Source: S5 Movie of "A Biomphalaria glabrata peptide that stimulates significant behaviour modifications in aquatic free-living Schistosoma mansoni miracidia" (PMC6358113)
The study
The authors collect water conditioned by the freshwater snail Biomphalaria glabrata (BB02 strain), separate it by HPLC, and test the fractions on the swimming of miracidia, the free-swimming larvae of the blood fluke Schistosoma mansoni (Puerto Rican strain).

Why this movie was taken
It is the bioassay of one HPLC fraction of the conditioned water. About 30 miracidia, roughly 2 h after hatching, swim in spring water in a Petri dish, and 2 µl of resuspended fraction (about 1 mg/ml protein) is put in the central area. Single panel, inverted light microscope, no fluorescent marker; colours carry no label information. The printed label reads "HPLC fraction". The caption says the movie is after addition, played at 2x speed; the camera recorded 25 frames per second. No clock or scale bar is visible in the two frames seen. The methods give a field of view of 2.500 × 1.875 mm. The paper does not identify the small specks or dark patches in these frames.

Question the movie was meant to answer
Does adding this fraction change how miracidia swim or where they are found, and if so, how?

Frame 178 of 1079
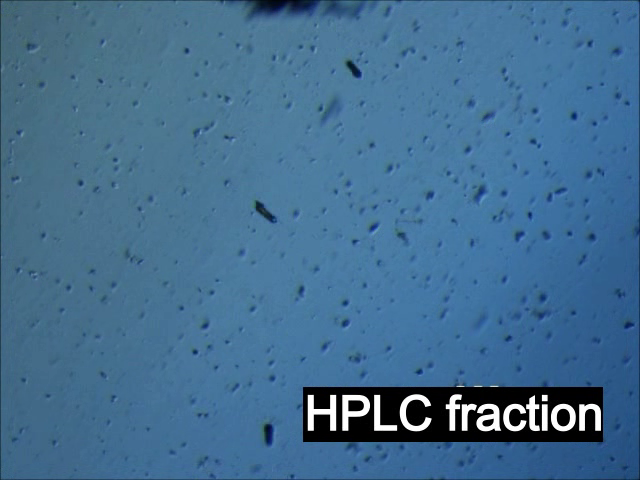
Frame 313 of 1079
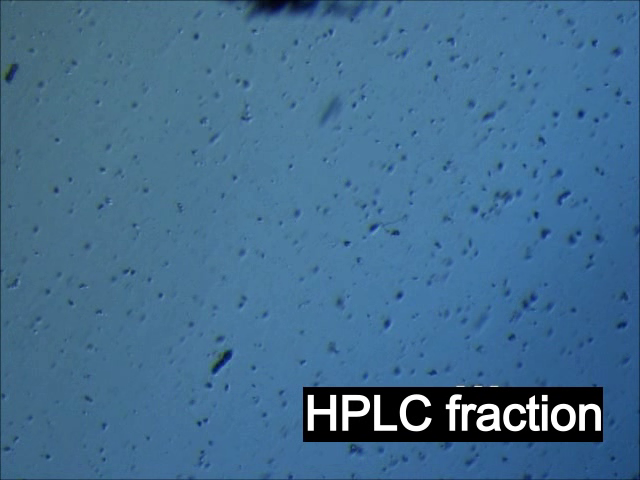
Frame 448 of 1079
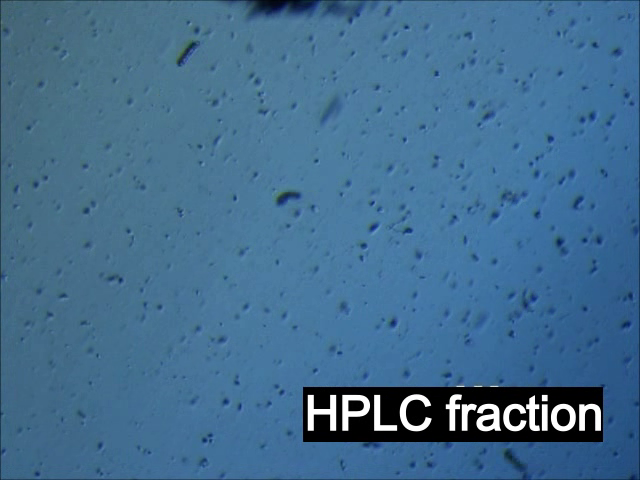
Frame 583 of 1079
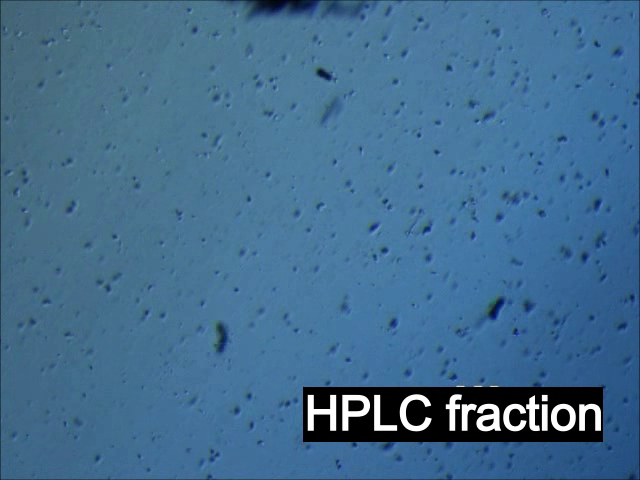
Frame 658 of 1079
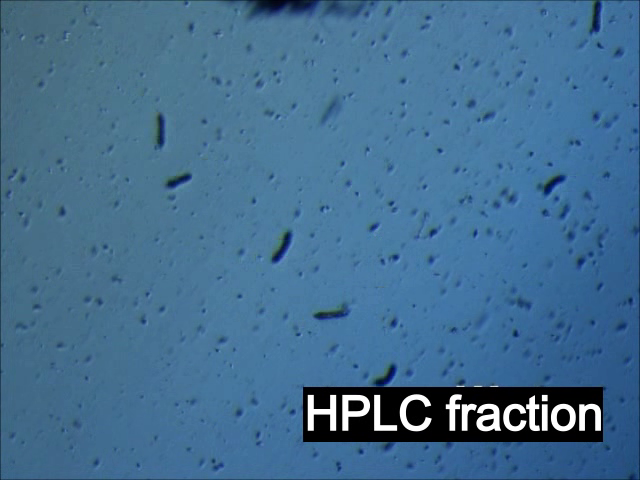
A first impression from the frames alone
The zone where larvae bend and pivot may move outward with time, as if tracing the moving edge of the cue patch. Seen: in the sampled frames, bent larvae lie near mid-field or just below it early on (62, 93, 124), right of centre around 247-370, and near the right margin or lower left late (524, 583, 585, 616, 647). The pipette tip was left of centre at frame 31. By eye the rightward shift is about 1 mm over roughly 45 s if playback is 2x. There are exceptions, such as bent larvae near mid-field at 448 and left of centre at 462. Established: this species turns most on leaving a cue region. Inference: turning sites could mark a spreading or drifting cue boundary, so the larvae would act as living tracers of an invisible gradient. The notes describe where pivoting occurs but not any trend.

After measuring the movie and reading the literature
Turning larvae shift briefly, then turn everywhere
In this one movie, the places where parasite larvae bend and pivot move away from the added snail fraction once, early on, but then return near it, so over the whole movie they do not trace a steadily spreading edge.

The needed tests of the idea, dyed fraction and a buffer drop, cannot be run on these files. What can be tested is where larvae bend over time.

The first reader proposed that bent, pivoting miracidia move outward after an attractive fraction is added, tracing the edge of the cue. The bent larvae are there and the stage is still. In all, 184 of 817 usable detections are bent, forming 55 bouts in one movie.

Over the full range the trend fails. Bent larvae show no drift in x (-0.02) or in distance from the drop site (0.06 [-0.26,0.41]), and the 55 bouts give r-t 0.18, p 0.19. Measured from the field centre there is a modest rise (0.26 [0.02,0.48]), which shuffling bend labels within tracks largely reproduces.

A check made after my first version went partly against it. In frames 43-350, bent larvae do shift away from the drop site (0.56 [0.19,0.70]) more than straight ones (difference 0.43 [0.06,0.66]). This is 22 bouts, p 0.013, and no single bout makes it. But the window was picked after seeing the data, and a bout-level test that allows for this gives p 0.21. The shift is a step near frame 250: nothing before it, nothing after 350. Later, larvae pivot close to the drop site again, while others pivot far away. A single spreading edge would not do that.

A strong moving ring would have been found (power 0.95-0.99), but a weak one might be missed (0.41-0.69). Two other movies could be tested. P12 has a small whole-range excess over straight larvae (0.16 [0.01,0.30]) but none early; filtered conditioned water is inconclusive.

Specks drift outward from near the delivery point, and those near the right edge start later. That the cue moves with them is inferred; specks also drifted before the drop. Larvae swim much faster than this drift.

The paper reports turning and retention and expects diffusion, but in the text and Figs 2, 3 and 5 that I opened it does not plot turn sites over time. Turning on leaving a cue, and border gathering, are published in PMC12704881, which also used expanding gradients.

My view: uneven local bouts in a growing crowd best explain the stills. A brief early outward shift was measured; its cause is untested. The larvae-as-tracers reading is not supported, with about 0.15 left for an early version.

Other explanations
(1) Turning at a moving cue edge. For: early shift in 22 bouts, p=0.013 uncorrected; specks near the right edge begin moving late; more turning on leaving a cue is published. Against: corrected p=0.21, late return near the drop site, no early trend in S6. About 0.15; as a front over the whole range, about 0.05. (2) Carriage by flow. Specks move about 3-12 px per 100 frames after the first moments, larvae about 42 px per two frames. About 0.03. (3) Stage, zoom or focus drift: right-edge specks are almost still early while the centre moves. About 0.02. (4) More larvae at the right: part of the best explanation, but it does not cover the early excess. (5) Non-specific response to any drop: cannot be tested, no buffer movie; about 0.05.

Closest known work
PMC12704881 (PLoS Pathog 2025; passages opened): S. mansoni miracidia turn more on leaving a cue region and gather at its border; without pre-diffusion gradients were 'consistently and dynamically expanding' and border accumulation was less pronounced. Same: boundary turning and an expanding gradient. Differs: agarose-cast arenas, 1 h videos; I saw no turn sites followed over time in the passages read. Left as new here: only an unproven early shift in one movie. PMC6358113 (source; opened): turning and retention, no trend. PMC7369018: opened by keyword, no match. PMC12236672, PMC9589101: search listing only.

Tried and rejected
Needed tests that could not be run: dye in the fraction, buffer drop, repeat drops of this fraction. My first version said no trend; a windowed test came out against that for frames 43-350 and is now reported. Detection-level ring control (rho 0.67) overstated power; redone on independent space-time cells, power is 0.95-0.99 for strong rings but 0.69 and 0.41 for weaker ones, so a weak front is not excluded. 45 bent-rich cells of 154: r-t 0.00, p=0.99. Within-track label shuffle: p=0.15, low power because tracks are short and local. Dropping the lower-left pivoter raises whole-range r-t to 0.31, post hoc. Heading-change turns and larva identity are coarse, tracks being fragmented (56 tracks, longest 35 points). Loitering bouts, r from field centre 0.56, p=0.09. Single-window speck source fits unstable. Speck outflow lacks a good control: specks drifted bodily before the drop (79% inward), and Theba shows no net outflow after its drop, though its view had shifted.

